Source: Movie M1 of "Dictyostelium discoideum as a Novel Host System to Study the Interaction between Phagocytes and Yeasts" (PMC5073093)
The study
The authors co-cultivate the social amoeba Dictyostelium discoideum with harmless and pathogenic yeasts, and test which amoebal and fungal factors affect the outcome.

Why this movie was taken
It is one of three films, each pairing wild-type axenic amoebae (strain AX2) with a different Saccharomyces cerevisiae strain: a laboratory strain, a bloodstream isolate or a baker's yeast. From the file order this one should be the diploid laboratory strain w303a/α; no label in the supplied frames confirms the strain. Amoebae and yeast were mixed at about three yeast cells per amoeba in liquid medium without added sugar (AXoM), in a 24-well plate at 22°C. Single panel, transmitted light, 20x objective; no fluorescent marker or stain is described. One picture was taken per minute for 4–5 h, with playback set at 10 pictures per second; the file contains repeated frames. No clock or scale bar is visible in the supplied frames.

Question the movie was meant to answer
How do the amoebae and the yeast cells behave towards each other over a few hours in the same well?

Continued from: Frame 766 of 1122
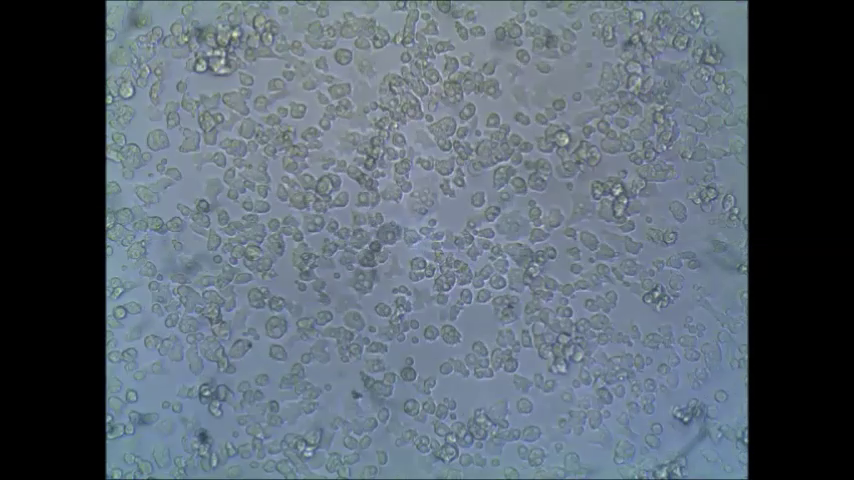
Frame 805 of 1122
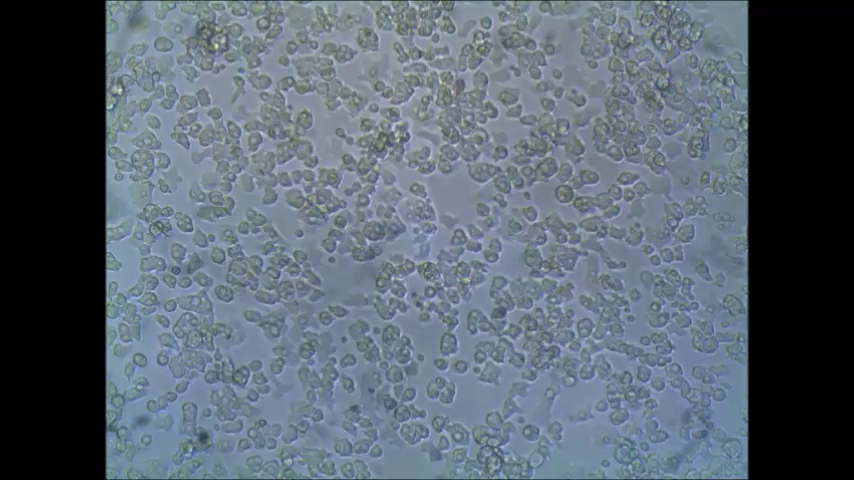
The amoebae keep remaking their contacts, and the broad, thin giant near the centre keeps its cluster of pale bodies through every change of shape. Over probably about ten minutes, this cell stays in nearly the same area, stretches into a long strip, then gathers itself again, and the bodies move with it. They are therefore inside the cell rather than lying across it, and their likeness to the single pale spot in many neighbours still favours several nuclei, with vacuoles or phagosomes as alternatives. A small, dark, yeast-sized ball also rides on the giant's edge for several minutes, and by the end dark-edged bodies lie among the pale ones. This could be a yeast stuck on and then drawn in, but I cannot separate that from a yeast lying on top.

The upper-left pile lasts throughout and tightens, so some knots resist the pull of crawling. In contrast, the knot right of the centre breaks up within the first few minutes, and a pile above it forms and flattens within minutes. Late on, a dark, compact knot gathers above and left of the centre. No streams feed these groups, so local adhesion still fits best. Small yeast-like cells remain free, without evident outgrowth.

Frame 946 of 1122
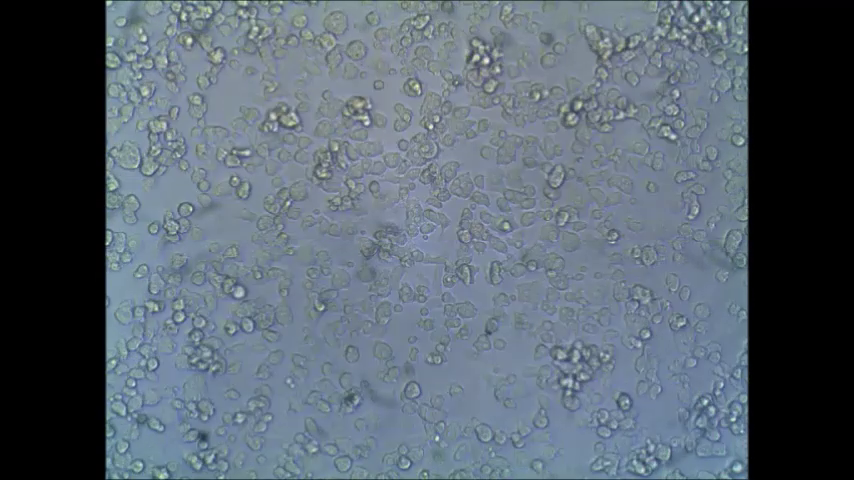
The amoebae are shifting toward larger, longer-lived clumps, though many still crawl singly. Over probably about 35 minutes, the clump toward the lower right, which had loosened, repacks at nearly its old site and grows into a bigger cluster of rounded bodies that stays for most of the interval; this spot has now held amoebae together, more or less tightly, for well over an hour. Another pile, above the centre, gathers in the second half and tightens. Focus rises early and exaggerates their height, but their persistence through later focus changes supports real piling.

At the upper right, cells form a slanting band, gather, extend again, and end as a large pile with a smaller group beside it. My repeated "no streams" needs qualifying: this is the first stream-like arrangement, but I cannot trace cells moving head to tail along it. Merging by adhesion remains likelier; early starvation signalling is possible.

The broad giant near the centre keeps its cluster of rounded bodies for about the first half-hour, long enough that stable contents such as nuclei remain likelier than a passing overlap, before its crowded surroundings make it hard to follow. For about ten minutes a small, probable yeast sits about one cell length from it without being taken. Yeast hidden within the clumps cannot be counted.

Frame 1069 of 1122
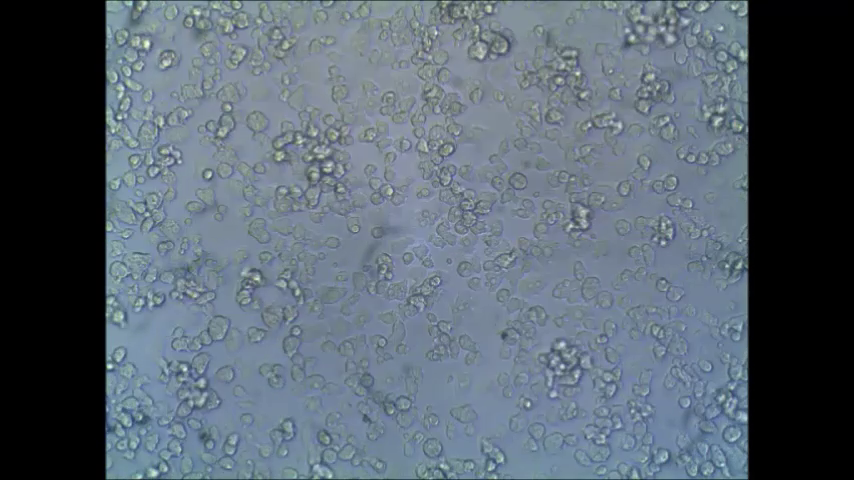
The amoebae keep merging into larger clumps, but these still rearrange rather than draw in the whole field. Over probably about half an hour, separate knots above and left of the centre join into an irregular chain, then a compact, curved pile. The pile loosens and ends as a broader cluster in the same area. Neighbours crawling in and sticking would produce this, with contacts yielding when members pull away.

The clump toward the lower right holds its ground while its outline opens and closes, so adhesion there outlasts repeated reshaping. The one above the centre, which I had seen tighten, disperses in the first half. At the upper right, the slanting band re-forms and lasts several minutes, then divides into separate piles. That weakens my stream reading: established streams usually feed a common centre, although early starvation signalling remains possible.

Most amoebae still crawl singly. A few small yeast-like cells remain free, without evident outgrowth; I see no traceable uptake, and clumps could hide yeast.

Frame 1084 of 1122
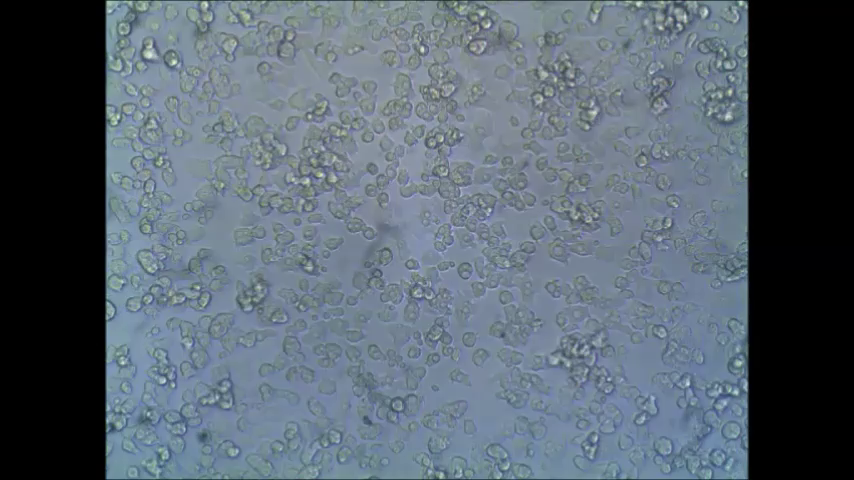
The amoebae's larger clumps stay roughly in place but partly slacken, so their members are still crawling against the adhesion that binds them. Over what is probably four or five real minutes, the pile above and left of the centre first tightens into bright, rounded cells. It then opens and spreads, while a second small group gathers on its left side. The lower-right clump also loses its compact form, drawing out into a ragged group. Left of and below the centre, by contrast, an open arc of cells packs into a small knot. This exchange of cells, with no shared centre, again fits reversible adhesion better than established developmental aggregation.

Just above the centre, a faint ring of small bodies stays together through most of the interval, probably inside a thin, broad amoeba. They could be yeast in phagosomes, vacuoles or several nuclei, and I cannot link this cell to the one noted earlier. A few small yeast-like cells remain free, with no traceable uptake or budding.

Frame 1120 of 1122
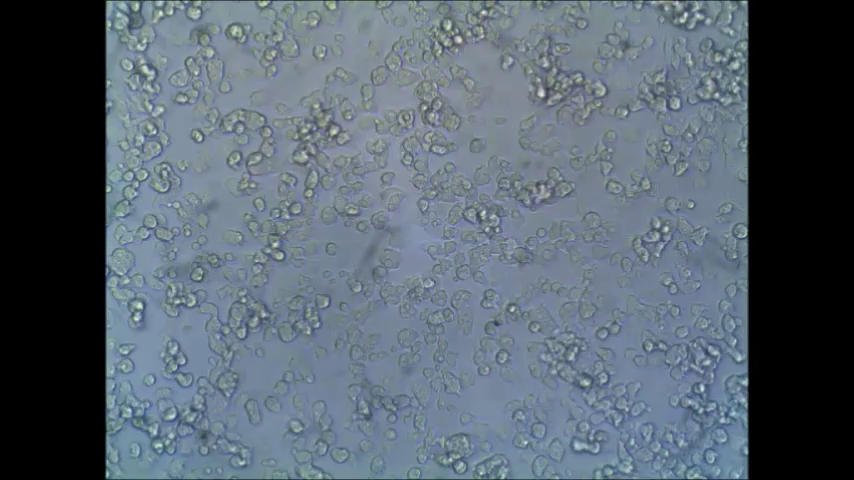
The amoebae are ending the film still motile and reversibly sticky, with no single aggregation centre. Over probably eight to ten real minutes, the pile above and left of the centre repacks into a tight knot, narrows, then broadens again in the same area. Left of and below the centre, the small knot breaks up as neighbouring cells regroup into two looser clusters. Compact knots gather right of the centre late on, the upper-right clump persists, and the lower-right one stretches into a ragged band. Crawling forces that both bring cells together and pull adhesions apart would explain this; early starvation signalling remains possible, but no established streams appear.

Toward the left margin, a few small, probable yeast cells stay together in nearly the same place while amoebae move around them, so contact is still no guarantee of uptake. Central cells fade as focus rises, which is not cell loss. I see no traceable engulfment or yeast outgrowth, leaving the balance of killing and budding unresolved.

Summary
Dictyostelium amoebae crawl by actin-driven protrusion and meet yeast that cannot move themselves, so the amoebae make the encounters. The film holds about 300 separate pictures, or about five hours at one per minute. In the first hour, spread, angular amoebae moved among many free yeast (frame 1). They crowded around central yeast by about 40 minutes, then dispersed (frames 148–214), and a few yeast passed from free to probably enclosed within about three minutes of contact. At about 58 minutes the view moved to a neighbouring, slightly overlapping part of the same layer (frame 217). Free yeast persisted there among motile amoebae (frame 289). At about two hours a giant spread amoeba rounded up and apparently divided into several cells (frames 427–503). Small adhesive knots were clear by then (frame 517) and kept forming and loosening past three hours (frame 766). Larger piles of rounded cells developed in the last hour or so. At five hours, several separate piles stood among single crawlers, with no common centre (frame 1120). Yeast never visibly outgrew the amoebae.

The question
The movie answers this partly. Amoebae stay motile, repeatedly contact yeast and probably ingest some: the clearest case runs from contact to a smooth amoeba with no yeast left outside (about frames 169–183), with similar captures at about frames 61–79 and 87–113. The cups are not resolved at one picture a minute. Other work shows that axenic strains such as AX2, which lack neurofibromin, take up yeast far more readily than wild-type strains (PMC4374526). Many contacts still end without visible uptake (frames 214, 316, 1120). Free yeast show no clear net fall over the first hour, or in the next quarter-hour in the new field; later, changed focus and piles prevent a fair count. I saw no definite expulsion, amoebal lysis, bud growth or yeast outgrowth. The movie therefore shows probable uptake but cannot establish killing or survival, and its frames do not confirm the strain.

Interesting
First, amoebae form larger piles late (frames 946–1120), and one site toward the lower right holds a clump, looser or tighter, for more than two hours. This could reflect early starvation signalling, or yeast bridging amoebae. I am confident of the piling, not its cause. Amoebae alone, extra nutrients, adhesion mutants and a cAMP-wave reporter would separate these.

Second, giant amoebae appear. One goes from a broad sheet to a sphere, then to several lobes and separate small cells in about 20 minutes (frames 427–503). This resembles the multi-furrow division of multinucleate Dictyostelium (PMC9016623). Another keeps about eight pale internal bodies for over an hour (frames 709–925). I am fairly sure the bodies are internal and think nuclei likelier than yeast or vacuoles. A nuclear marker, fluorescent yeast and a phagosomal pH dye would tell.

Third, some yeast stay put while amoebae pass close by (frames 316, 1120). Uptake may depend on wall recognition, amoebal satiety or yeast shape; cups can stall at the neck of a budded yeast and let it go (PMC3022777). I am fairly sure that contact alone is insufficient, but cannot rank these causes. Confocal imaging at seconds per frame with actin-labelled amoebae, comparing single, budding and wall-altered yeast, would measure uptake per contact.

